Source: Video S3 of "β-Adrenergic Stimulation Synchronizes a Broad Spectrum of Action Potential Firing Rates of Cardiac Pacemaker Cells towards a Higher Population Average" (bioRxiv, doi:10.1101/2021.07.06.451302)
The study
The authors enzymatically isolate single sinoatrial node cells from hearts of male guinea pigs and record calcium signals in each cell twice, before and about 5 min after the start of β-adrenergic stimulation with 1 μM isoproterenol, to compare responses from cell to cell.

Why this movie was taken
It is the basal recording, before any isoproterenol, of one cell; a separate movie shows the stimulated state. The cell is loaded with the calcium dye Fluo-4 (shown in grey, brighter when cytosolic calcium rises). Single panel, widefield fluorescence, 63x oil objective, CCD camera, 35°C, in physiological bathing solution. Sampling was 100 frames per s, so 351 frames at 10 ms cover about 3.5 s. No clock or scale bar is visible in the two frames supplied; the sensor size and objective suggest roughly 0.25 μm per pixel, but this is not stated.

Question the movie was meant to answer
How does the calcium signal in this unstimulated cell behave over time, where in the cell does it change, if at all, and with what timing?

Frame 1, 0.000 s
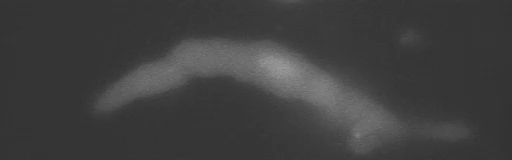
This is a single sinoatrial node cell, a pacemaker cell isolated from its neighbours, so any rhythm it shows must be its own. In such cells, as known from other work, two oscillators are coupled. The sarcoplasmic reticulum, refilled by SERCA, releases calcium through ryanodine receptors as small local events, many of them late in diastole. Sodium-calcium exchange extrudes that calcium and carries inward current, which joins funny and calcium currents in depolarizing the membrane. The action potential then opens L-type channels and triggers release throughout the cell, seen as a global calcium transient. Basal cAMP/PKA and CaMKII activity set the pace, and isoproterenol usually speeds it up. This recording asks what the cell does before that push: beat regularly, beat irregularly, or make only local releases or none.

The cell has the long, tapering, slightly bent form typical of node cells, with a side lobe and a thin process at one end. Fluo-4 is moderately dim and fairly even along it. One frame cannot say whether this is true quiescence, rest between beats or the tail of a transient. The brighter oval in the body is probably the nucleus, where Fluo-4 often looks brighter, or a thicker region; a local calcium release there would fade within tens to hundreds of milliseconds. The tiny bright point in the lobe could be trapped dye or a release site.

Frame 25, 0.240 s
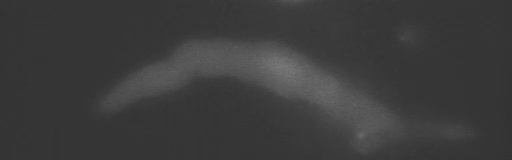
The cell is clearing calcium from its cytosol, probably on the falling limb of a global transient that began before the recording. Fluo-4 dims by about a third along the body, lobe and process together over 0.24 s, without a travelling front, so removal is cell-wide. As known from other work, SERCA pumps most of this calcium back into the sarcoplasmic reticulum while sodium-calcium exchange extrudes the rest. Bleaching could contribute, and a later rebound would argue against it as the main cause.

Against this decline the cell makes two small local releases. A spot flashes at 0.18 s where the lobe joins the rest of the cell and fades over about 20 ms; another appears at 0.19 to 0.20 s in the body's end nearest the lobe. Each raises Fluo-4 by roughly a fifth to a quarter over about 2 μm (if the estimated pixel size holds) while the surrounding cytosol keeps falling, as expected if a cluster of ryanodine receptors opens in a store that is refilling. Neither spreads into a wave.

The oval also fades but stays brighter than its surroundings, as expected if it is the nucleus, where calcium typically falls later. The bright point in the lobe persists as the cell dims, favouring trapped dye over a release site. The lobe's slight shift is probably drift.

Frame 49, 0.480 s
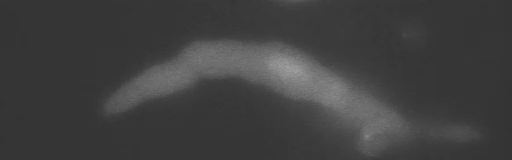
The cell fires a global calcium transient, most likely driven by a spontaneous action potential, so it is active without isoproterenol. Fluo-4 lifts faintly over most of the cell at 0.27 s and brightens first along the cell border at 0.28 s while the interior lags. It then fills the body, lobe and process, peaking near 0.31 s. This edge-first order along the length fits L-type calcium entry triggering ryanodine receptors beneath the membrane, with calcium then spreading inward by diffusion or further release, rather than a wave from one end. The rebound rules out bleaching as the main cause of the earlier fading.

Clearance is slower: Fluo-4 falls from about 0.32 s, loses half its rise in roughly 80 ms and is still above its pre-beat level at 0.48 s. The oval rises proportionally less than the cytosol, so it looks dark at the peak, and then falls more slowly and stands out again, strengthening the nuclear reading.

An early bright edge also crosses where the body meets the lobe region, suggesting a membrane fold or perhaps an attached second cell, which would qualify the "isolated cell" reading. No distinct local release stands out in the last 30 ms before the beat, though dim ones could be missed.

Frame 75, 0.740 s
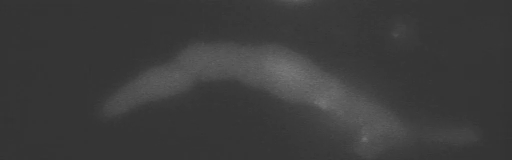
The cell has cleared most of its transient and, as calcium nears its diastolic level, makes two local releases at almost the same place. Fluo-4 falls along the body, lobe and process together, with no travelling front. The drop is steeper at first and then slows, as expected when SERCA and sodium-calcium exchange work on less cytosolic calcium. The oval fades more slowly than its surroundings, again fitting a nucleus.

At 0.66 s, about 0.38 s after the upstroke, a small patch brightens by about a fifth in the body's end nearest the lobe, then broadens and fades over some 20 to 30 ms, as calcium from a brief release would. At 0.74 s a second, brighter patch (about 30% above its surroundings' trend) appears close by on the inner edge of the bent body, while the rim elsewhere stays at its diastolic level. Place and timing fit ryanodine receptors opening beneath the membrane as the store refills, and the repeat suggests a favoured release site. In guinea pig node cells, local releases mostly lie near the cell border and contribute to late diastolic depolarization (PMC5612473); whether these help trigger a beat is untested here.

The lobe's point persists, so it is probably trapped dye. The cell and nearby debris shift together, so bath motion explains the earlier lobe shift better than relaxation.

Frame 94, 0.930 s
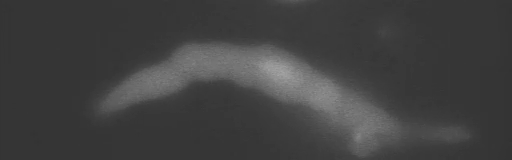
The cell fires a second spontaneous beat, 0.47 s after the last, so without isoproterenol it is pacing at about two beats per second; one measured interval cannot establish regularity. Between 0.75 and 0.77 s Fluo-4 jumps along the whole body, lobe and process, far too fast for a diffusing wave and as expected if an action potential opens L-type channels and triggers ryanodine receptors cell-wide. The edges again lead the interior, and the stretch just before the lobe peaks last, near 0.80 s. Clearance then runs several times slower, still incomplete at 0.93 s. The oval rises proportionally less than the cytosol and then outlasts it, as a nucleus would.

The bright patch at 0.74 s preceded this upstroke by only one 10 ms frame, at a moment when the rest of the membrane showed no rise. It is therefore a local release in the last moments of diastole. Its timing allows it to add inward exchange current that helps bring the membrane to threshold, but it may equally have been opened by the first L-type channels; calcium alone cannot separate these.

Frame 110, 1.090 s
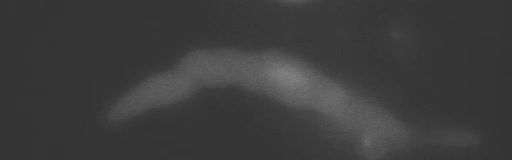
The cell is in the declining phase of its second beat, returning cytosolic calcium toward diastolic level. Fluo-4 dims gradually along body, lobe and process together, with no travelling front and no clear local release. That fits removal throughout the cell, probably mainly SERCA refilling the sarcoplasmic reticulum while sodium-calcium exchange extrudes the rest. The absence of visible release fits a store not yet refilled and ryanodine receptors still recovering, though events dimmer or briefer than this sampling resolves could be missed, particularly while the cell is moving. The oval stays brightest, as a nucleus should.

The lobe's point persists but blurs and loses contrast as the cell is displaced, so focus explains much of its fading and trapped dye remains likely but unproven. The cell and a neighbouring speck shift together, which again indicates bath motion rather than contraction.

If the first interval of about 0.47 s repeats, the next upstroke should come near 1.23 s, a first test of regular pacing.

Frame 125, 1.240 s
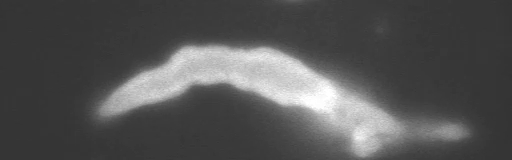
The cell fires its third beat on time, so without isoproterenol its pacing now looks regular: both intervals are about 0.47 s, near two per second, though two intervals remain a small sample. Until 1.20 s Fluo-4 was still declining slowly. By 1.24 s it has jumped along the body, lobe and process, again consistent with an action potential triggering release cell-wide.

A local release again comes just before the beat. At 1.21 s a small patch rises by about a third on the inner edge of the body beside the nucleus, while the rest of the cell is unchanged. At 1.22 s the whole rim lifts together, most strongly along that same edge, which is the foot of the global transient. A local release thus preceded the foot by one frame in two successive beats, in neighbouring but not identical places. That fits ryanodine receptors near the membrane opening late in diastole, as either a contributor to threshold or a response to the first calcium-channel openings.

The bright rim and darker interior again fit entry and release near the membrane. The nucleus looks dark mainly because its signal rises proportionally less. The body's end nearest the lobe is brightest again, partly because it is already brighter than the adjoining stretch at rest, so thickness or focus contributes.

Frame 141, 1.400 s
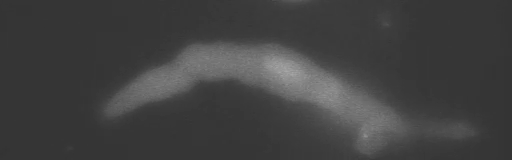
The cell completes its third transient and quickly clears most of the calcium. Fluo-4 peaks near 1.26 s as the rise spreads from the rim into the interior, then falls along body, lobe and process together, steeply at first and more slowly by 1.40 s. With no travelling front, removal looks cell-wide, probably by SERCA and sodium-calcium exchange.

The oval is darker than the surrounding cytosol at 1.27 s, matches it near 1.30 s and is the brightest region by 1.40 s. It rises about threefold where cytosol rises about fivefold, and takes roughly 0.11 s to lose half its rise, against 0.06 to 0.09 s in deep cytosol. This crossover is strong support for a nucleus, whose calcium changes less and leaves late.

The body's end nearest the lobe is bright at the peak, and its border with the adjoining stretch softens as that stretch peaks 10 to 20 ms later. During clearance its brightness falls in near proportion to its resting level, so a thicker or better focused region explains much of the excess; display saturation hides its true peak.

No local release is clear. The lobe's point re-emerges as the lobe dims, still favouring trapped dye.

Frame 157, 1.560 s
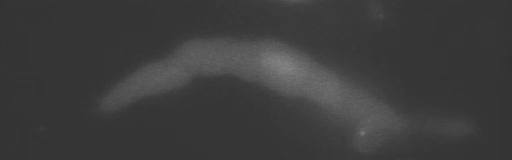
The cell is in the slow late part of its third calcium decline, returning toward diastolic level. Fluo-4 dims gradually along body, lobe and process together, with no travelling front or clear local release. This again fits cell-wide removal, probably with SERCA restocking the sarcoplasmic reticulum for the next beat while sodium-calcium exchange extrudes the remainder.

The nucleus also fades but remains brightest, consistent with calcium leaving it late. The body's end nearest the lobe stays about a quarter brighter than the adjoining stretch throughout, even as both dim. A constant proportion points to thickness, dye or focus rather than extra calcium held there.

The lobe's point outlasts the dimming around it, still favouring trapped dye. Nearby specks drift the same way as the cell but farther, as expected if bath flow moves a partly anchored cell.

Regular pacing predicts the next upstroke near 1.7 s, so any late diastolic release should appear shortly before then.

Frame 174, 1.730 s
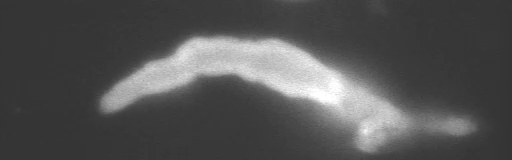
The cell fires its fourth beat on schedule: Fluo-4 is still at its diastolic low at 1.70 s, lifts slightly over the whole cell at 1.71 s and has jumped along the body, lobe and process by 1.73 s. The latest interval is 0.49 s after two of 0.47 s, so basal pacing without isoproterenol looks regular with slight variation. The near-simultaneous rise again fits an action potential triggering release cell-wide.

A local release precedes this beat too, at a new place. At 1.68 s a small spot, about half as bright again as its dim surroundings, appears on the inner edge at the bend, on the far side of the nucleus from the lobe. It broadens at 1.69 s and fades at 1.70 s while the rest of the cell stays low. This brief event about 30 ms before the foot, separate from the global rise, fits ryanodine receptors near the membrane firing on their own late in diastole. The cell as a whole shows no late diastolic rise, so such events are few or small.

The body's end nearest the lobe again shows a sharp step. The same proportional step exists at rest, so thickness or focus contributes, but the early-bright rim crossing there also suggests a membrane fold or an abutting second cell.

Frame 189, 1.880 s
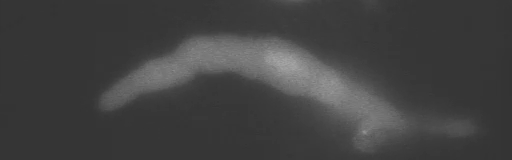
The cell completes its fourth transient and clears most of the calcium within about 0.1 s of the peak, in nearly the same sequence as the third. This beat-to-beat repeatability fits a store that reloads to a similar level each cycle.

Calcium first outlines the body's end nearest the lobe as a bright, curved rim around a dimmer core. By 1.76 s the core has filled, as expected if release begins near the membrane and calcium then spreads inward. The rim curving across the cell's width supports a membrane boundary there. The adjoining stretch rises by a similar factor but peaks about 20 ms later, which softens the step for a time; as both clear, their resting difference in brightness returns. Either calcium crosses an incomplete boundary, or each side releases and clears its own; these frames cannot tell which.

The nucleus is darker than cytosol at 1.76 s, blends in near 1.80 s and is brightest by 1.88 s, repeating the earlier crossover. Fluo-4 falls cell-wide without a travelling front or clear local release, consistent with SERCA and sodium-calcium exchange.

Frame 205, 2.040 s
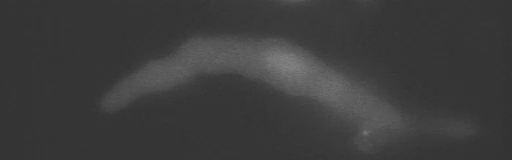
The cell is in the slow late decline of its fourth transient, drawing calcium down toward diastolic level before its next beat. Fluo-4 dims smoothly along body, lobe and process together, with no travelling front and no patch that appears and fades as a local release would. As in the earlier cycles, this fits cell-wide removal, probably SERCA refilling the store and sodium-calcium exchange extruding the remainder.

The body's end and the adjoining stretch dim in proportion, so calcium on the two sides of the step falls at nearly the same rate. Any boundary between them therefore separates regions with similar removal. The nucleus remains brightest, but its contrast shrinks late, as expected if its calcium drains into cytosol that has already cleared.

The lobe's point stays distinct as the lobe dims, still favouring trapped dye. Regular pacing predicts the fifth upstroke near 2.2 s.

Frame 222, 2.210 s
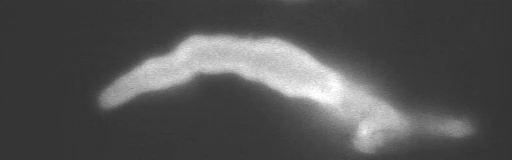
The cell fires its fifth beat on schedule. Fluo-4 declines to its diastolic low by 2.17 s and is still near it at 2.18 s. It lifts across the cell at 2.19 s and by 2.21 s has jumped along body, lobe and process. Four successive intervals of 0.47 to 0.49 s now support steady pacing near two beats per second without isoproterenol.

At 2.18 s two separate spots brighten by about a fifth while the cytosol around them does not: one in the body's end near the 0.74 s site, one where the lobe joins the rest of the cell. When the whole rim lifts one frame later, the first of these sites is the brightest. Local releases thus came just before the foot of the second to fifth beats, at several places near the membrane. This fits ryanodine receptors becoming ready to open late in the cycle, whether they help carry the membrane to threshold or are opened by the first calcium entry.

At 2.21 s the rim leads a dimmer interior that includes the nucleus, again fitting L-type entry triggering release near the membrane. The lobe also shows a bright curved edge around a dimmer core, so edge-first release probably operates there too. The step at the body's end recurs.

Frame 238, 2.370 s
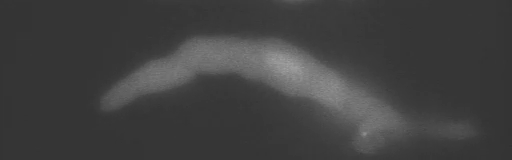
The cell completes its fifth transient, carrying calcium from the rim into the core within about 30 ms and then clearing most of it by 2.37 s. At 2.21 s Fluo-4 is brightest along the edges, but by 2.24 s the deep cytosol on both sides of the nucleus outshines them. That is fast for diffusion alone, so inner ryanodine receptors probably join in, although the thicker middle also adds light.

The thin process is already dimming by 2.24 s while deep cytosol in the body is at its peak. Its high surface-to-volume ratio would let membrane entry fill it quickly and exchange empty it early.

The nucleus is darker than cytosol at 2.24 s, blends in near 2.28 s and is brightest by 2.37 s, repeating the crossover. The step at the body's end softens as the adjoining stretch catches up, then returns in proportion as both sides clear. Fluo-4 falls steeply, then more slowly, with no travelling front or clear local release, so clearance is also repeatable from beat to beat.

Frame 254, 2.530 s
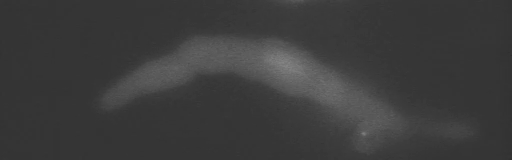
The cell is in the slow late decline of its fifth transient, still lowering cytosolic calcium before the next beat. Fluo-4 dims smoothly along body, lobe and process together, with no travelling front and no patch that appears and fades as a local release would. This matches the earlier cycles, so cell-wide removal, probably by SERCA and sodium-calcium exchange, looks consistent from beat to beat.

The nucleus stays brightest while its contrast shrinks, as calcium probably drains into already cleared cytosol. The body's end and the adjoining stretch again fall in step. The thin process becomes faint early, in keeping with its high surface-to-volume ratio, though its low signal limits that reading.

The membrane has probably repolarized and may already be slowly depolarizing, which Fluo-4 does not report directly. Regular pacing predicts the sixth upstroke near 2.7 s, so any late diastolic release should come after this interval.

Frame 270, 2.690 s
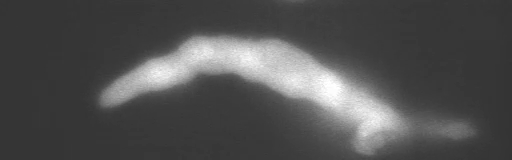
The cell fires its sixth beat slightly early, so its basal pacing is rhythmic but not perfectly even. Fluo-4 keeps falling through 2.62 s and has jumped along body, lobe and process by 2.64 s, 0.44 s after the previous upstroke, about 40 ms sooner than the interval before. The earlier "steady" reading should therefore allow modest beat-to-beat variation.

A small local release appears at 2.56 s where the lobe joins the rest of the cell, at or near one of the sites active at 2.18 s, and fades over about 20 ms. It comes 0.36 s after the fifth upstroke and some 70 ms before the foot of this beat. It could have added inward exchange current that shortened diastole, but one event cannot show that; fluctuations of membrane channels would do the same.

Calcium again appears at the rim first, including the curved border at the body's end, and fills the core over the next 20 to 40 ms. By 2.69 s deep cytosol on both sides of the nucleus is brightest, while the nucleus, which rises proportionally less, looks dark. The peak is about 5% lower than in the beat before. The thin process is already dimming as the stretch beside the lobe catches up. The trigger time varied, but the pattern of release did not.

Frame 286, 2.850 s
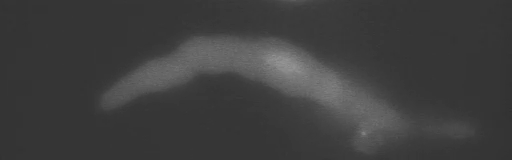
The cell clears most of its sixth transient, and the early beat does not change how it recovers. Fluo-4 falls along body, lobe and process together, losing half its rise in about 80 ms and three quarters in about 130 ms, as in the other beats, with no travelling front. That again fits SERCA and sodium-calcium exchange working cell-wide, with less calcium to remove as the level falls. The peak itself was slightly low, the smallest so far, as expected if a shorter diastole left the store or its ryanodine receptors a little less recovered, although bleaching and small focus changes could contribute. The shortened interval therefore probably reflects when the membrane reached threshold rather than a different mode of release or removal.

The nucleus blends into the cytosol by about 2.72 s, stands out by 2.77 s and is clearly brightest by 2.85 s, so the crossover keeps its usual delay of roughly 0.1 s after the upstroke. The step at the body's end softens and then returns to its resting proportion. No local release is clear; the lobe's point simply re-emerges as the lobe dims. The next upstroke is expected near 3.1 s.

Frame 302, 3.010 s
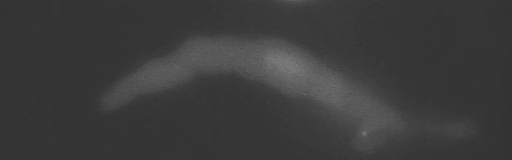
The cell is in the slow late decline of its sixth transient, still lowering cytosolic calcium toward the diastolic level. Fluo-4 dims smoothly along body, lobe and process together, with no travelling front. The early sixth beat is therefore followed by the same late recovery as the others, again fitting cell-wide removal, probably by SERCA and sodium-calcium exchange.

The body's end nearest the lobe and the stretch beside it fall in proportion. The nucleus stays brightest, but its contrast shrinks as its calcium probably drains into already cleared cytosol.

No convincing local release appears: a faint speck in the arm on the far side of the nucleus at 3.01 s is barely above noise. At least 0.37 s has passed since the sixth upstroke without another beat, so the cell has not sped up further so far. An upstroke by about 3.1 s would show whether the pace returns to roughly 0.47 s per beat.

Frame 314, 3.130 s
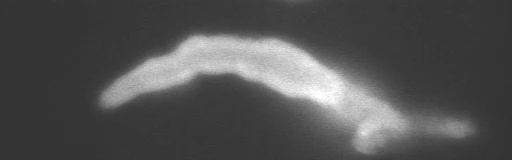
The cell fires its seventh beat at about its usual pace, so the early sixth beat did not start a sustained speeding up. Fluo-4 sinks to its diastolic low by 3.10 s, lifts at 3.11 s, then jumps along body, lobe and process by 3.13 s. The interval is 0.48 s. Six intervals of 0.44 to 0.49 s now average 0.47 s, so basal pacing is rhythmic with modest variation.

The foot at 3.11 s is informative: the outline sharpens along most of the cell at once, including the process, as expected if an action potential opens L-type channels and starts release beneath the membrane nearly everywhere. Within this rim a few stretches are brightest, including the inner edge between nucleus and lobe and the edges at the bend, so release starts unevenly, probably where ryanodine receptor clusters are dense or well coupled. This cell-wide foot differs from the patches at 0.74, 1.21, 1.68 and 2.18 s, which stood alone while the rest of the rim was still at rest.

At 3.13 s the rim and the body's end are brightest while the nucleus is dimmer, repeating earlier beats. No distinct local release precedes this foot, so such an event is either not required for a beat or can escape widefield imaging.

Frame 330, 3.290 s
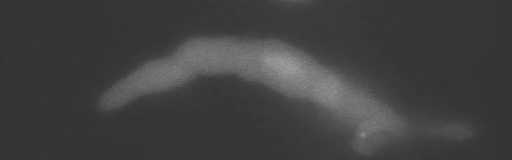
The cell completes its seventh transient and clears most of the calcium within about 0.1 s of the peak, in the same order as before. Between 3.13 and 3.16 s calcium moves from the rim into the core. Deep cytosol on both sides of the nucleus then outshines the edges, again too fast for diffusion alone and so probably aided by inner ryanodine receptors. The thin process is already dimming while the stretch beside the lobe catches up.

Fluo-4 falls steeply until about 3.24 s and then more slowly, cell-wide and without a travelling front, as expected if SERCA and sodium-calcium exchange work throughout. The nucleus is darker than cytosol at 3.16 s, blends in near 3.20 s and is brightest by 3.29 s. The step at the body's end softens and then returns to its resting proportion.

After this usual interval the peak recovers by a few per cent from the early beat, with the same decay. That fits a store or ryanodine receptors slightly less recovered after the short interval, and suggests that variation lies mainly in when the beat is triggered. No local release is clear.

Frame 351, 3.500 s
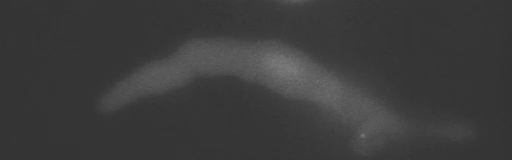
The cell is in the slow late decline of its seventh transient, and the recording ends before an eighth beat, due near 3.6 s. Fluo-4 dims gradually along body, lobe and process together, with no travelling front and no patch that appears and fades as a local release would. This again fits cell-wide removal, probably SERCA restocking the store while sodium-calcium exchange extrudes the rest. The nucleus stays brightest with shrinking contrast.

Over 3.5 s this unstimulated cell fired seven global transients, 0.47 s apart on average, with one slightly early. Calcium rose at the rim first, then in the core; the nucleus rose proportionally less and fell more slowly. Between beats the cell made a few small, brief local releases near its edge or at the lobe junction, at 0.18 to 0.20, 0.66, 0.74, 1.21, 1.68, 2.18 and 2.56 s. Most came in the last fifth of the cycle, and four of the seven beats followed one within about 30 ms. A calcium-clock component is therefore visible, though not its effect on the membrane. No such event was seen just before the first and seventh beats, and dim ones could escape widefield imaging. Whether the lobe region belongs to a second cell remains open.

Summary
This sinoatrial node cell fires spontaneously without isoproterenol. The recording opens with calcium still falling, probably from an earlier beat, and then shows seven global transients. Their upstrokes fall near 0.28, 0.75, 1.23, 1.72, 2.20, 2.64 and 3.12 s. Intervals are 0.44 to 0.49 s, averaging 0.47 s, or roughly 127 beats per minute, with about 3.5% variation.

Late in most cycles, small patches of calcium about 2 μm wide (if the estimated pixel size holds) appear near the cell's edge and at the lobe junction for 10 to 30 ms, as expected of ryanodine receptors opening in a refilled store. An action potential then probably opens L-type channels and triggers release everywhere. Fluo-4 rises at the rim first and peaks in deep cytosol some 30 ms later. Half the rise is lost in about 80 ms and three quarters in about 130 ms, probably as SERCA refills the store and sodium-calcium exchange extrudes the rest. The nucleus outlasts the cytosol (1.88 s). The sixth beat came about 40 ms early with a peak about 5% lower and unchanged decay. In other work, coupled membrane and calcium oscillators set this rhythm; this movie shows only its calcium side.

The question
The movie answers the main question clearly: basal calcium behaves as rhythmic, whole-cell transients with modest interval variation. All seven upstrokes are nearly simultaneous along the cell; the 2.69 s frame shows calcium high throughout, whereas the 1.09 and 3.50 s frames show late decline.

It also shows local diastolic releases, though few. Spots that brighten while their surroundings stay level appear at 0.18 and 0.19, 0.66, 0.74, 1.21, 1.68, 2.18 (two) and 2.56 s. Those at 0.74, 1.21, 1.68 and 2.18 s precede the cell-wide foot by 10 to 30 ms. No distinct event comes just before the first and seventh beats, and the whole-cell signal shows no clear late diastolic rise. Whether the releases drive the beats is not shown, since membrane potential was not recorded. Dimmer events could be missed, seven beats cannot establish long-term regularity, and the isoproterenol response is untested here.

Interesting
1. Local releases cluster at about 80 to 97% of the cycle where the preceding beat is seen, and return to favoured sites: the body's end nearest the lobe and the lobe junction. Guinea pig node cells are known to make such releases near the cell border (PMC5612473). Presence: fairly confident for the strongest four (0.66, 0.74, 1.21, 1.68 s), moderate for the rest; role in timing: open. Test with simultaneous voltage recording, and with ryanodine or exchange block.

2. Calcium appears at the rim first, yet deep cytosol peaks within about 30 ms, with recurring bright foci (2.69 s). Inner ryanodine receptors may amplify entry; thickness could explain some foci. The bright body's end nearest the lobe is one such case: it shows no larger proportional rise than the adjoining stretch, although saturation hides its peak. A bright rim does cross there, so a fold or attached second cell remains possible. Rim-first order: fairly confident; inner release: moderate; boundary: low. Test with confocal line scans, ryanodine receptor labelling and membrane-dye z-stacks.

3. The nucleus rises about threefold where cytosol rises about fivefold, and loses half its rise in roughly 0.12 s against 0.06 to 0.09 s. Just before the next beat it still holds about a tenth of its rise, so it smooths calcium between beats. Its rise is not measurably later than that of deep cytosol, but widefield light from cytosol above and below could hide a delay like that seen by confocal imaging in ventricular cells (PMC6373492). Nuclear identity: confident; any effect on transcription: speculative. Test with a DNA dye, a nuclear-targeted calcium sensor and paced rates.

